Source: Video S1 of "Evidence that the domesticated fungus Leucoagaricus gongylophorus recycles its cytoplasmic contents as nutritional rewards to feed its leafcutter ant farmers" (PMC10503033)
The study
Leafcutter ants farm this fungus and eat its gongylidia, swollen hyphal cells about 30 µm across that grow in bundles called staphylae. The authors use electron, light and confocal microscopy, cultures with added drugs and RNA sequencing to study how gongylidia form.

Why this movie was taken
It is part of the imaging of the inside of gongylidium cells. A staphyla, by the methods collected from the fungus garden of a laboratory Atta colombica colony, was stained for 30 min with dextran conjugated to Alexa Fluor 647 (100 µg/ml in PBS) and washed twice. The single channel, shown in cyan, is the dextran fluorescence; brighter means more label. Spinning-disk confocal, 25x water-immersion objective, one panel. The time lapse covers 20 min in 80 frames (about 15 s apart if evenly spaced; no clock is printed). Scale bar 20 µm. Red arrows, fixed in the image, were added by the authors to point to gongylidia of interest.

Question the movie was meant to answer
Where is the dextran label found inside gongylidium cells, what can be seen in their vacuoles, and does any of this change over time?

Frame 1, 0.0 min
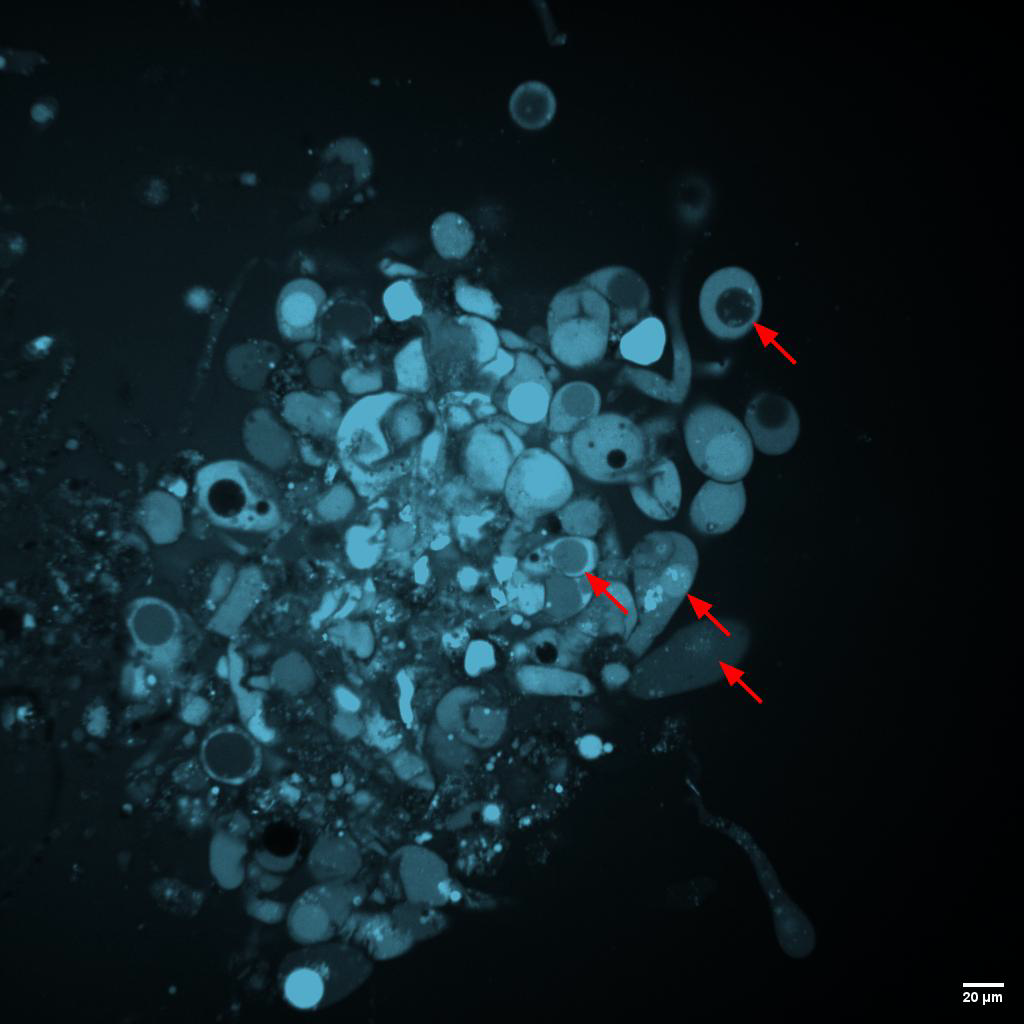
The staphyla is a cluster of gongylidia, hyphal cells that the fungus swells and packs with nutrients for its ants. Each typically houses a large vacuole (PMC12483630), reported to arise by autophagy and to store metabolites and enzymes (PMC11373429), with the cytoplasm pressed around it. Dextran is a hydrophilic sugar polymer that should not cross intact membranes. Label inside a cell therefore suggests endocytosis or a leaky membrane, and its distribution can outline the compartments.

After staining and washing, the cells are already loaded, but very unequally. In several, dextran fills the cytoplasm and is largely excluded from a round vacuole; the outermost arrowed gongylidium has such a dark vacuole, with small paler particles inside. Another arrowed cell has a bright cytoplasmic rim around a moderately labelled vacuole. The elongated arrowed cell holds a round compartment, probably a vacuole, that outshines its cytoplasm and contains still brighter specks; a very bright, irregular clump lies beside it. The lowest arrowed cell is dim, with faint granules and a slightly brighter speckled patch near its tip. At the cluster's edge, a thin hypha ends in a modest swelling, perhaps a young gongylidium.

These differences may reflect vacuole age, content or membrane integrity. The angular, brightest cells are possibly damaged, though they sit at the display's ceiling, which can hide internal structure. Diffuse cytoplasmic label could also mean leakage.

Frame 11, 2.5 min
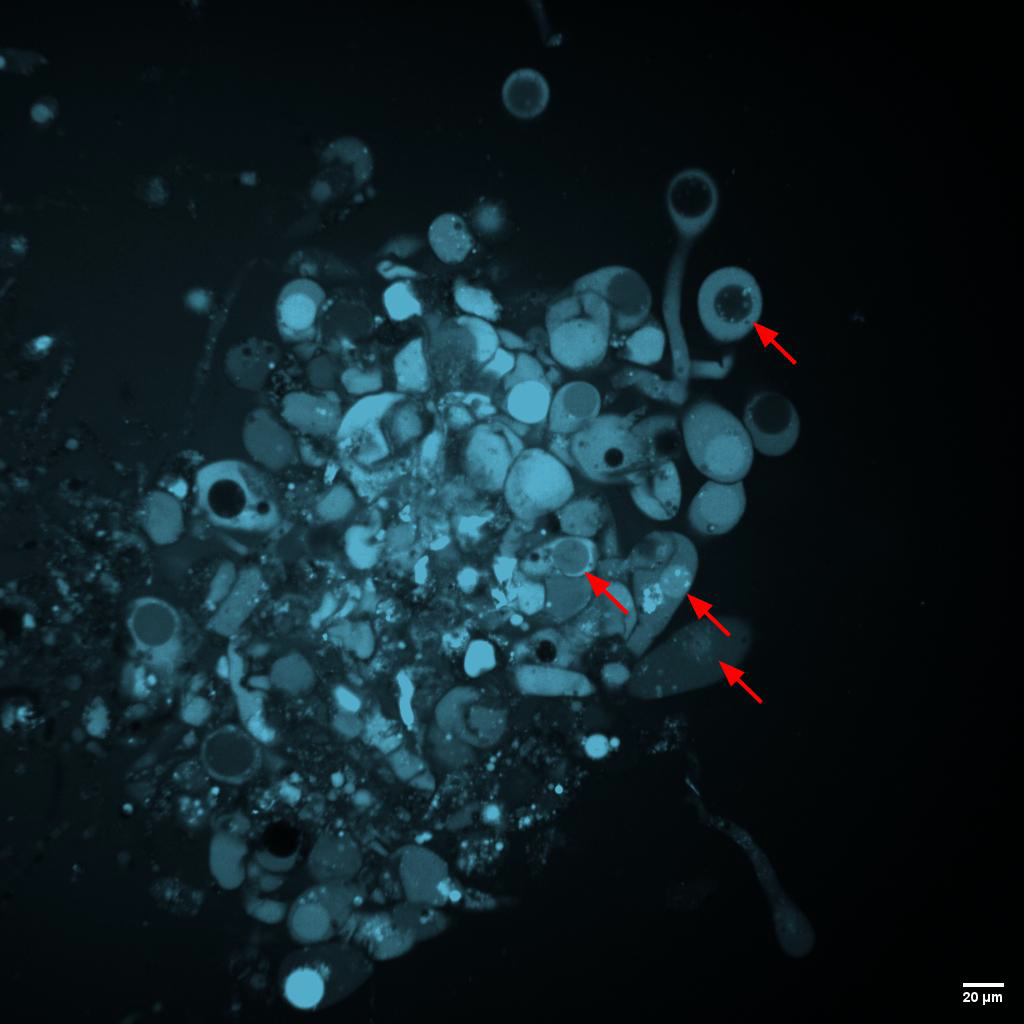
Most gongylidia keep their dextran where it was: dark vacuoles stay dark beside labelled cytoplasm, so their membranes still hold the label back over these minutes. In the outermost arrowed cell, the particles inside the vacuole change position while the vacuole keeps its outline, about 18 µm across. In the elongated arrowed cell, the bright specks inside the round, labelled vacuole also change places from one image to the next, while the bright clump beside it stays put. Both sets of particles are probably loose in vacuolar fluid and diffusing.

One of the angular, brightest cells, at the cluster's outer side, behaves differently. Between about 0.5 and 1.3 min its labelled profile shrinks by over a quarter, from about 385 to 280 µm², and it dims; afterwards it goes on fading more slowly, while its neighbours largely hold their brightness. Abrupt loss of volume and label fits a damaged cell losing its contents, although no escaping plume is visible and movement out of the focal plane remains possible.

Nearby, a gongylidium on its stalk-like hypha comes into focus, revealing labelled cytoplasm around a dark vacuole that also holds particles. This is a change of view, not new swelling or uptake.

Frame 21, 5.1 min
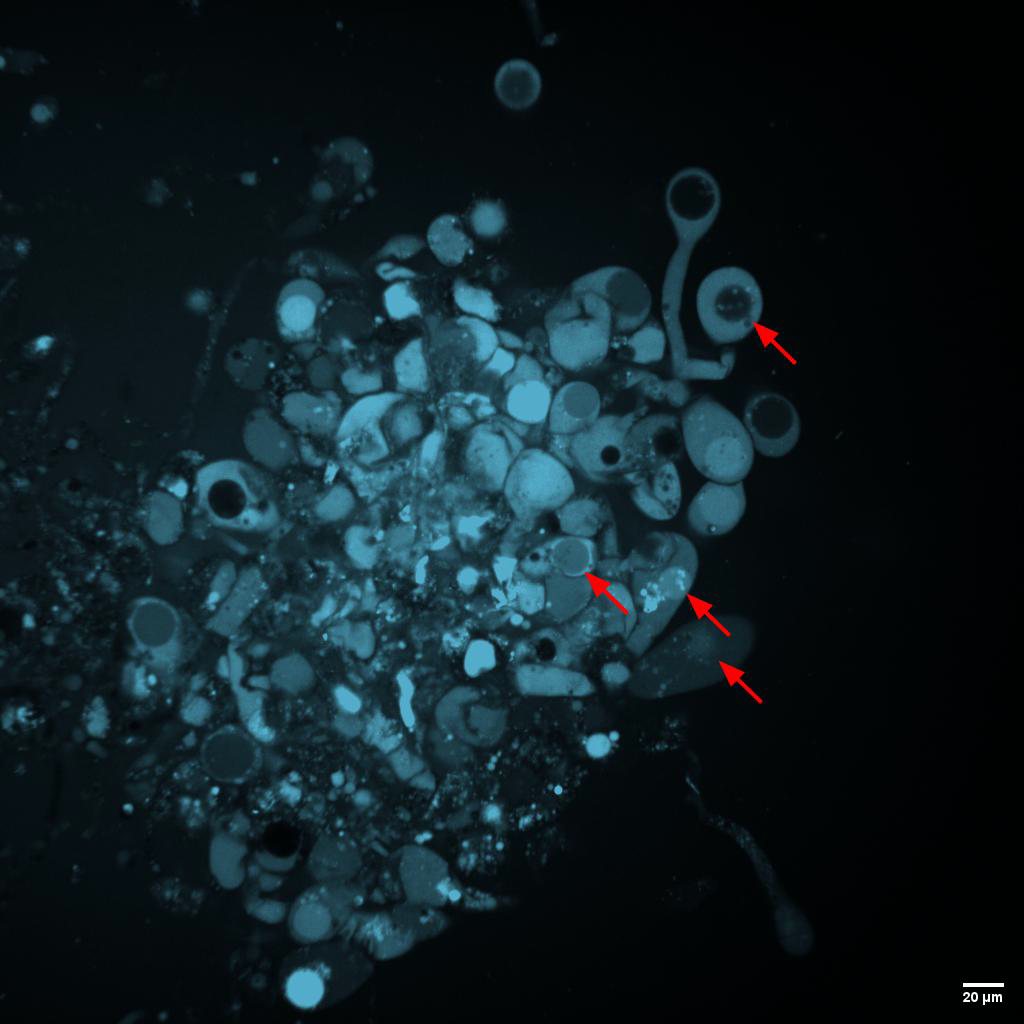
Across most of the cluster the gongylidia keep dextran in the same compartments, with no sign of it flooding into the dark vacuoles. Vacuoles that already outshine their cytoplasm also keep their contrast. About five minutes of stability argues against fast leakage across these vacuole membranes, but does not show how the label first got in.

Movement is clearest inside the vacuoles. In the outermost arrowed gongylidium, the particles keep rearranging, now gathering more toward the middle, with no consistent direction. In the elongated arrowed cell, a few bright specks keep changing places within the round, labelled vacuole, whose boundary is clear. The larger clump beside it barely moves, so it is a separate deposit, in the cytoplasm or in a compartment of its own.

In the lowest arrowed cell, the speckled patch near the tip widens into a round compartment, about 15 µm across and nearly half again as bright as the cytoplasm, probably a vacuole. The stalked gongylidium and its side branch sharpen, and small dark vacuoles become clearer in a cell deeper in the cluster. Because several structures change together, a slow focus shift is likelier than growth or new vacuoles. The bright cell that shrank earlier now only fades gradually.

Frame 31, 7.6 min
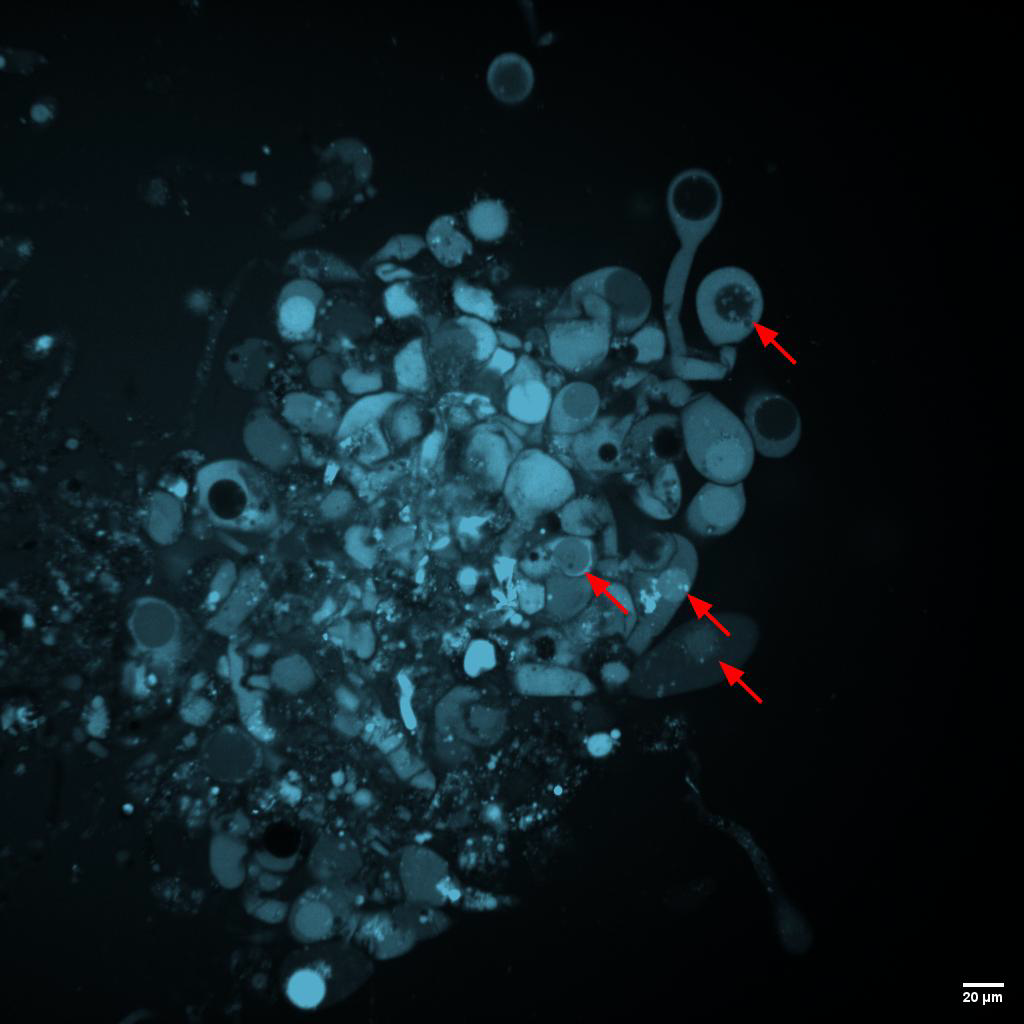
Most gongylidia still hold dextran in separate compartments: dark vacuoles remain dark in labelled cytoplasm, and moderately labelled ones neither fill nor empty. Their vacuole membranes are evidently holding, with no sign of bulk delivery of label on this timescale.

One oval gongylidium at the inner flank, beside the cell with a large dark vacuole, breaks this pattern. It keeps an even label and outline until 7.3 min, but by 7.6 min its labelled profile is about 30% smaller and its centre about 15% dimmer, while its neighbours do not change. A focus shift explains so sudden and isolated a change poorly, so a damaged cell losing its contents is the likelier reading, though the escape itself is unseen. Deeper in the cluster, a small, very bright cell fades more gradually from about 6 min and blurs as it does, which fits loss of focus as well as leakage.

The vacuolar cargo keeps moving. In the elongated arrowed gongylidium, the specks go on rearranging inside the round vacuole, and the clump beside it changes only slowly. The outermost arrowed cell's particles also rearrange inside a steady outline. The lowest arrowed cell's round compartment stands out more, probably as focus moves deeper into it.

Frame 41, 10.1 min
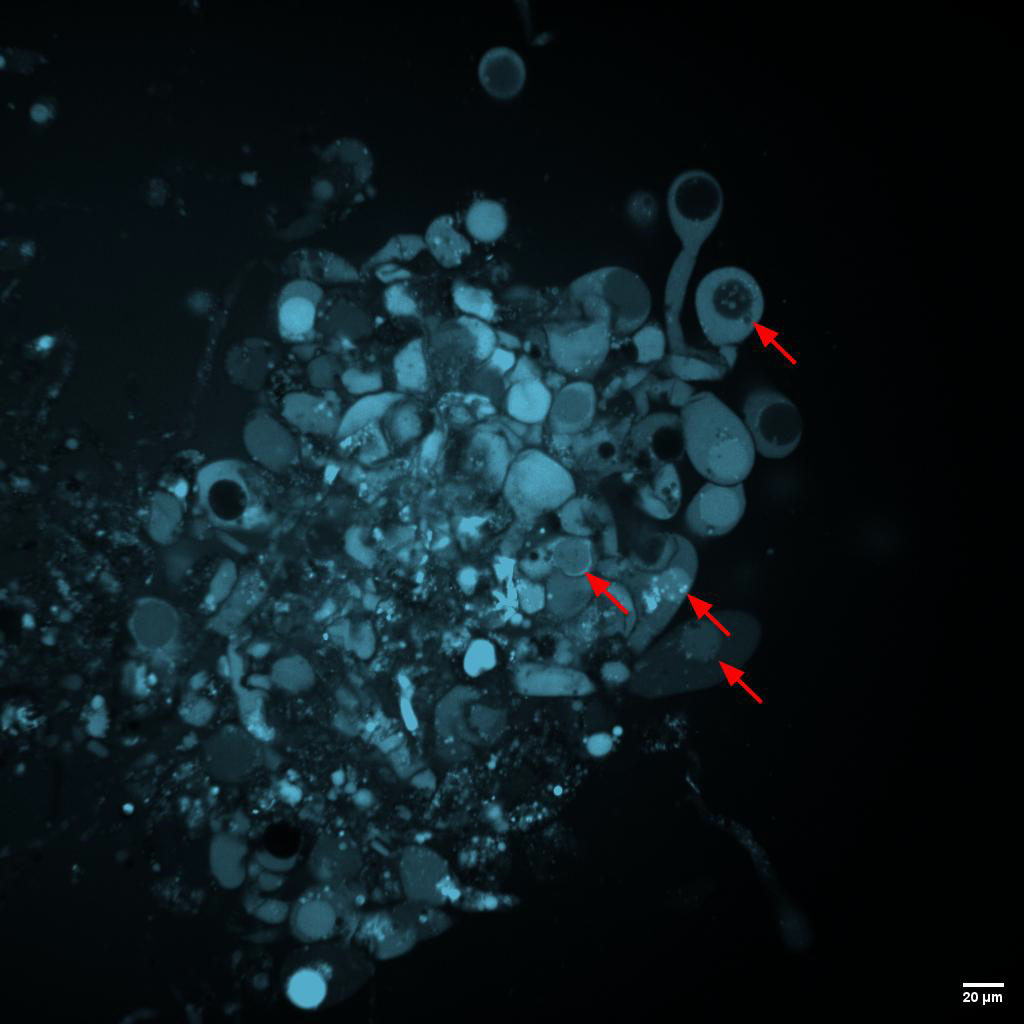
Most gongylidia still keep dextran out of the same dark vacuoles, extending the evidence for intact vacuole membranes to ten minutes. The cytoplasmic rims are less stable. In the middle arrowed cell and two gongylidia on the cluster's inner side, the bright rim seen at the start has thinned and lost most of its contrast, while the vacuole inside keeps nearly the same label. The rim may be losing dextran outward or sliding out of focus; either way, the vacuole has not visibly taken it up.

The oval cell that shrank at 7.6 min goes on fading to about half its former brightness, so its loss began suddenly and continued for about two minutes.

In the elongated arrowed cell, several specks are scattered through the round vacuole and the clump beside it stays in place. Reversible scattering with no lasting direction favours loose cargo jostling in fluid. The outermost arrowed vacuole holds more pale bodies than before against an equally dark lumen. The lowest arrowed cell's round compartment, about 19 µm across, now contains a small dark spot, perhaps a body that excludes dextran.

In the cluster's centre, a very bright cell is slightly dimmer and its neighbour more angular; slow leakage or a focus shift would explain either.

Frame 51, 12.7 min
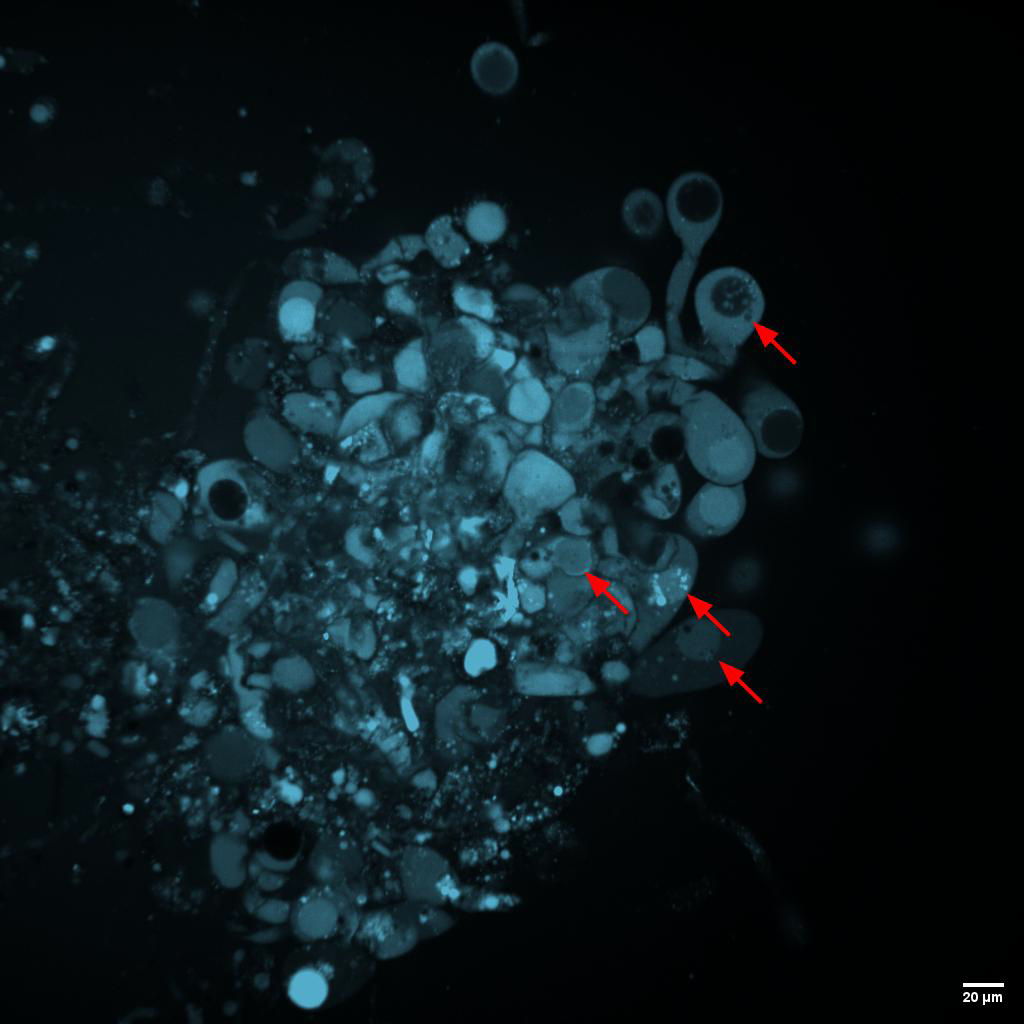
The gongylidia still keep dextran out of the dark vacuoles at nearly 13 minutes: these neither fill nor lose their outlines, and no further cell abruptly dims. For the vacuoles, the label pattern therefore looks like a state set up during staining, not uptake still in progress, even though overall signal is slowly falling, probably in part by bleaching.

Vacuolar contents remain the clearly active part. In the elongated arrowed cell, the specks keep rearranging within the round vacuole, with several now near its outer side. The clump beside it has slimmed from an irregular mass to a rod with a rounded end, a slow change that could come from deformation or from a different optical slice. In the outermost arrowed cell, the pale bodies take up another arrangement in an equally dark lumen, as mobile bodies would.

The lowest arrowed gongylidium's round compartment stays brighter than its cytoplasm, by about 1.6 to 1.7 times, and keeps its small dark spot. A gongylidium beside the stalked one first shows as a small solid disc, then as a wider one with a darker centre. A focal plane moving from the cell's cap toward its middle would give this sequence, so it is not growth.

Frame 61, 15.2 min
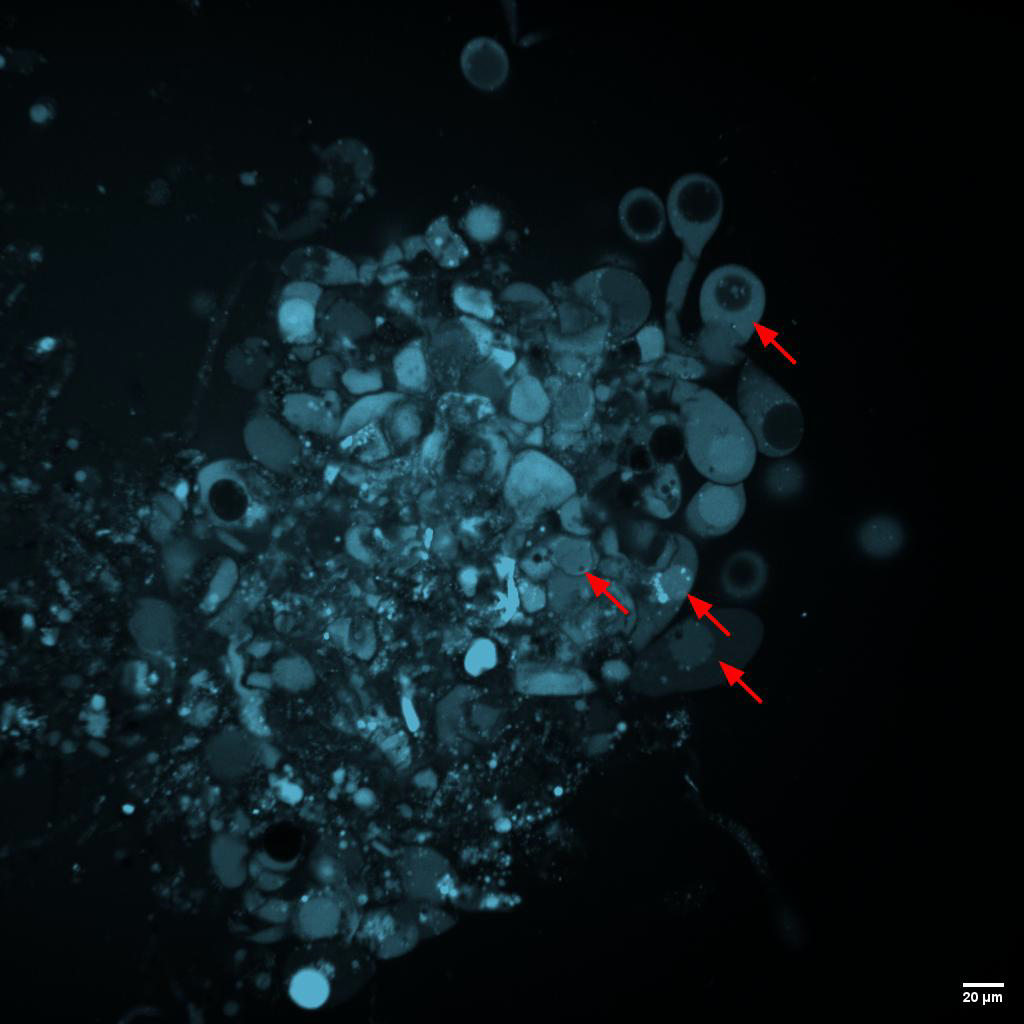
The gongylidia still separate dextran by compartment at 15 minutes, and the vacuoles that exclude it remain sharply dark. The lowest arrowed cell's round compartment, about 23 µm across in this view, remains clearly brighter than the surrounding cytoplasm, so its vacuole probably holds more label; its widening profile is more likely a better focal plane than new delivery.

Inside the elongated arrowed cell, only a few specks show in the round vacuole, near its outer side, while the rod-shaped clump beside it stays where it was. Fewer pale bodies show in the outermost arrowed vacuole, but its lumen is no brighter, so nothing suggests leakage into it. Two gongylidia outside the cluster sharpen into labelled rims around dark vacuoles over the same minutes, so the focal plane is probably shifting. In the centre, a gongylidium with a moderately labelled vacuole loses that vacuole's clear boundary gradually and becomes granular, which focus could explain.

At the cluster's lower edge, a small bright cell, already dimming slowly, falls to about half its brightness between about 13.7 and 14.4 min and stays faint. This third abrupt loss fits a damaged cell releasing its contents, but no escape is visible, and the concurrent focus shift makes that reading less secure.

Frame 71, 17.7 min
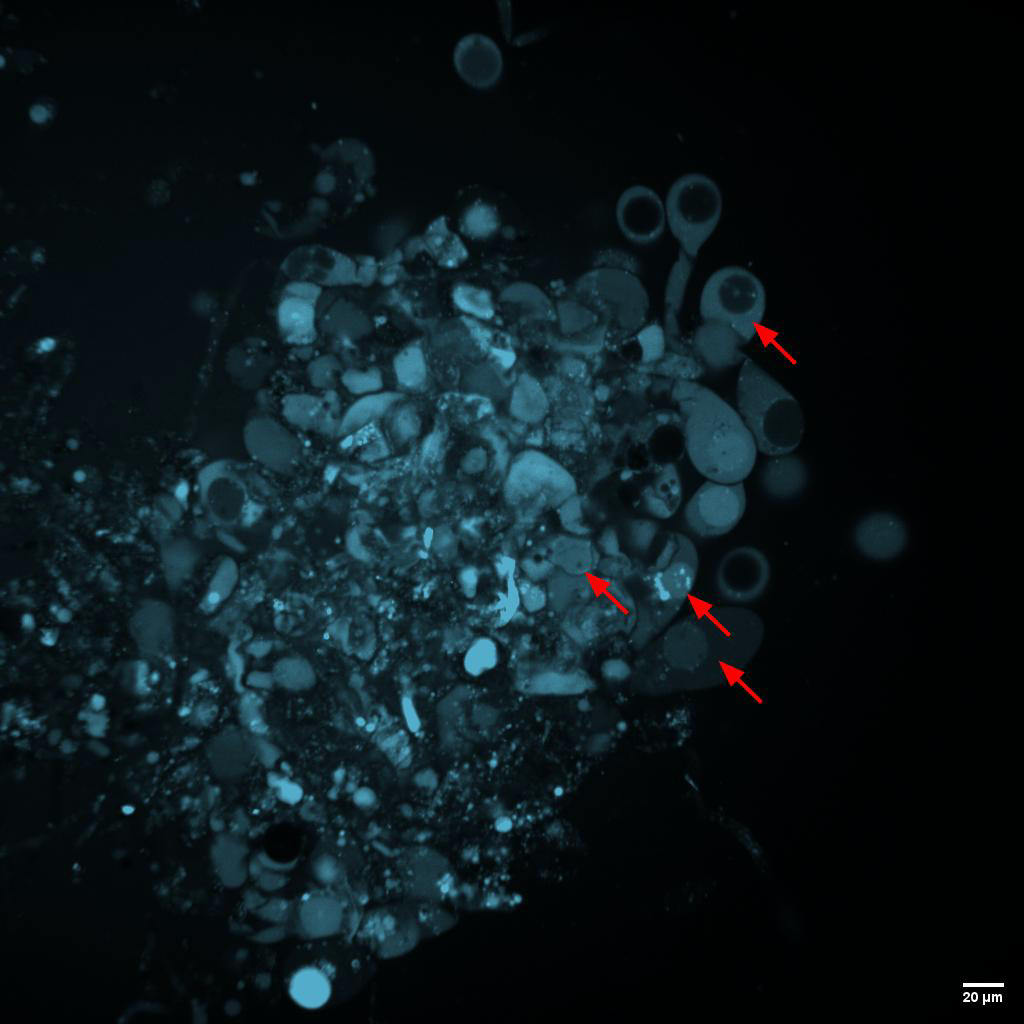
One gongylidium at the cluster's inner flank appears to lose the barrier around its vacuole. Its sharply dark vacuole persists to 16.5 min, its outline shifts slightly at 16.7 min, and by 17.0 min it holds label at roughly a third of the cytoplasm's level; it climbs to just under half by 17.7 min. The surrounding cytoplasm dims over the same interval while the round outline remains, which fits dextran spreading inward through a suddenly permeable or torn vacuole membrane. A fast step followed by a slower rise suggests a partial opening, not complete collapse. This is too abrupt for gradual endocytic delivery.

Other dark vacuoles keep excluding dextran, so the failure is not cluster-wide. A focal shift alone would not easily fill a vacuole of nearly unchanged size. Its cause is unknown; damage or imaging stress are possibilities.

In the elongated arrowed gongylidium, more specks show in the round vacuole again, mostly near its outer side, while the clump beside it keeps its rod shape. The lowest arrowed cell's vacuole stays well outlined and lies nearer the cell's narrow base than before, and a gongylidium outside the cluster sharpens, probably through focus drift.

